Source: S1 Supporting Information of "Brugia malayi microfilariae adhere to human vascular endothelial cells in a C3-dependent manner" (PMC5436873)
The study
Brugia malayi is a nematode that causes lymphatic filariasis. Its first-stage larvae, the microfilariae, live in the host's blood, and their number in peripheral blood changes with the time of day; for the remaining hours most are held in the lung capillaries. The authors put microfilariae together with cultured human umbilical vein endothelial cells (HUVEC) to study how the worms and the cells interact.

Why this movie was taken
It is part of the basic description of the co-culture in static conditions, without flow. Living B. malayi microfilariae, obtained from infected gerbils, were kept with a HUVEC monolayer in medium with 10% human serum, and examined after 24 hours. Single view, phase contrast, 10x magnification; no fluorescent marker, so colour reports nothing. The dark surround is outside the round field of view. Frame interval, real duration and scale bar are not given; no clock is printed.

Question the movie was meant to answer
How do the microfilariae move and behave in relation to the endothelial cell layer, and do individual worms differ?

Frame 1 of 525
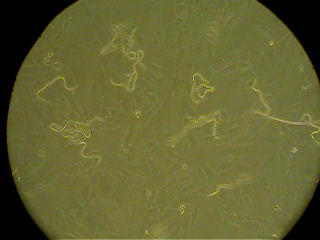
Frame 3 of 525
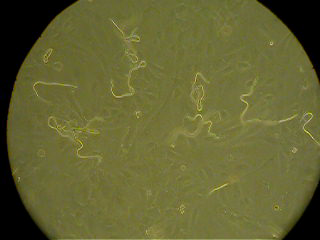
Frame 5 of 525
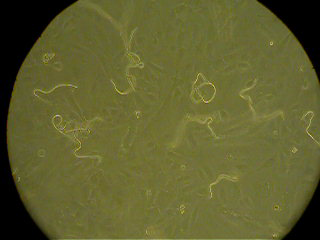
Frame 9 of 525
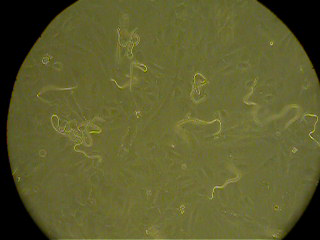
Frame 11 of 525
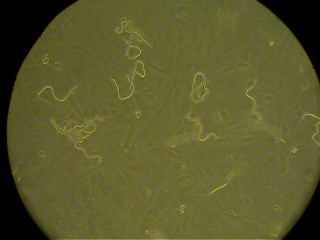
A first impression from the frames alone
Three worms stay restrained at both ends while the middle keeps bending. Each worm refolds into arcs, S-shapes and zigzags between two end positions that hardly change over the whole movie. The two ends stay apart by a similar distance, so the worm neither draws itself together nor stretches out. A single sticky organ at one pole would not predict this. Adhesive material at both poles, or sheath stuck at both ends, would. Two holds might also resist flow better than one, but that is a guess because no flow was applied.

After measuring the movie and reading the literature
Some worms are stuck down at both ends
Three of three larvae checked stay fixed near both ends to a layer of blood-vessel cells while the middle of each keeps bending, and the paper that published this video already says that larvae hold on by one or both ends.

Brugia malayi microfilariae were kept with human endothelial cells for a day without flow. The first reader said three worms stay held at both ends while the middle bends. That holds for 3 of 3 worms. The field does not drift and no frames repeat.

One test did not help: looking for motion outside the area two holds allow failed to separate these worms from a one-ended worm, because other worms cross it. Two others did. Traced tips lie a median 0.7 to 2.2 px from their usual place, midpoints 5.4 to 6.1 px; the one-ended control worm has a held end at 1.8 px and a free end at 22.3 px. The spread is wider in some traces, where faint static lines join the worm. Using every frame, a bright body lies at each of the six holds in 95 to 100% of frames, at mid-body points in 38 to 49%, and at the control's usual free-tip point in 8%. The worm beside the looped one scores too high, since its ends lie on static marks, and the control's own hold scores only 59%. Crops through the movie agree.

The behaviour appears in one of five other movies: under high flow one worm keeps both ends in a small area while its loop changes shape, by eye. One movie is ambiguous; three show no clear case.

The source paper reports it. Its text says worms use one end and sometimes both, citing this movie, whose legend says the same, and electron microscopy shows a worm at the cell layer by both ends. The reader's explanation, adhesive material at both poles or sheath stuck at both ends, is close to the paper's: C3 is described as concentrated at both ends, and adhesion falls without C3, with heated serum and without the sheath. More worms bind to fixed cells, so an active cell response is not required. Those counts do not separate one-ended from two-ended worms, so the cause in these three is inferred. Some holds may be ends lodged under cells, which the paper also sees.

A pale strand runs past the left worm's hold, and a thread lies below one end of the high-flow worm. Either could be sheath or buried tail; my sliding test did not decide. That two holds resist flow better than one is untested.

Searches found no other report. The finding is real but is the titled result of this movie; only the tip measurements are added.

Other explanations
1. An end lodged under or inside a cell. For: the paper reports burrowing by SEM; a pale strand runs past the left worm's hold. Against: more binding to fixed cells (Fig 5). Not resolvable here; about 25%, overlapping with the best explanation.
2. A stuck empty length of sheath. For: the same strand, and a thin thread below one end of the S3 worm (frames 17, 29, 30). Against: arc length to the left hold, 49.9 px (5-95% 40.5-55.2), shows no clean sliding. About 25% for the left worm.
3. Snagging on debris or another worm. For: static marks at both ends of the worm beside the looped one. Against: the other two worms show no such debris at their ends. About 8%, up to 15% for that worm.
4. Measurement artefact. Against: checks. The failed motion test neither supports nor refutes it. About 3%.
5. Two holds resist flow better than one: untested; one worm under flow and no detachment comparison. Cannot tell.

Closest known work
PMC5436873, the source paper (text passages opened; all figures): same observation, same movie, same proposed polar C3 and sheath basis. Left as new: only tip positions over time for three worms. PMC3510151 (opened in passages): same worms with endothelial cells, but about leukocyte migration; the passages found do not say which end binds. Searches 23-25 gave no other paper on two-ended attachment.

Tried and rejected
Low-threshold tracing joined background to the tips. Arc length as a test of sliding in a fixed sheath was inconclusive, since blurred poses also shorten it. The motion-outside-the-reach test did not separate worms from control. Looped worm and tangles not tracked because bodies cross. Two-hold resistance to flow could not be tested.

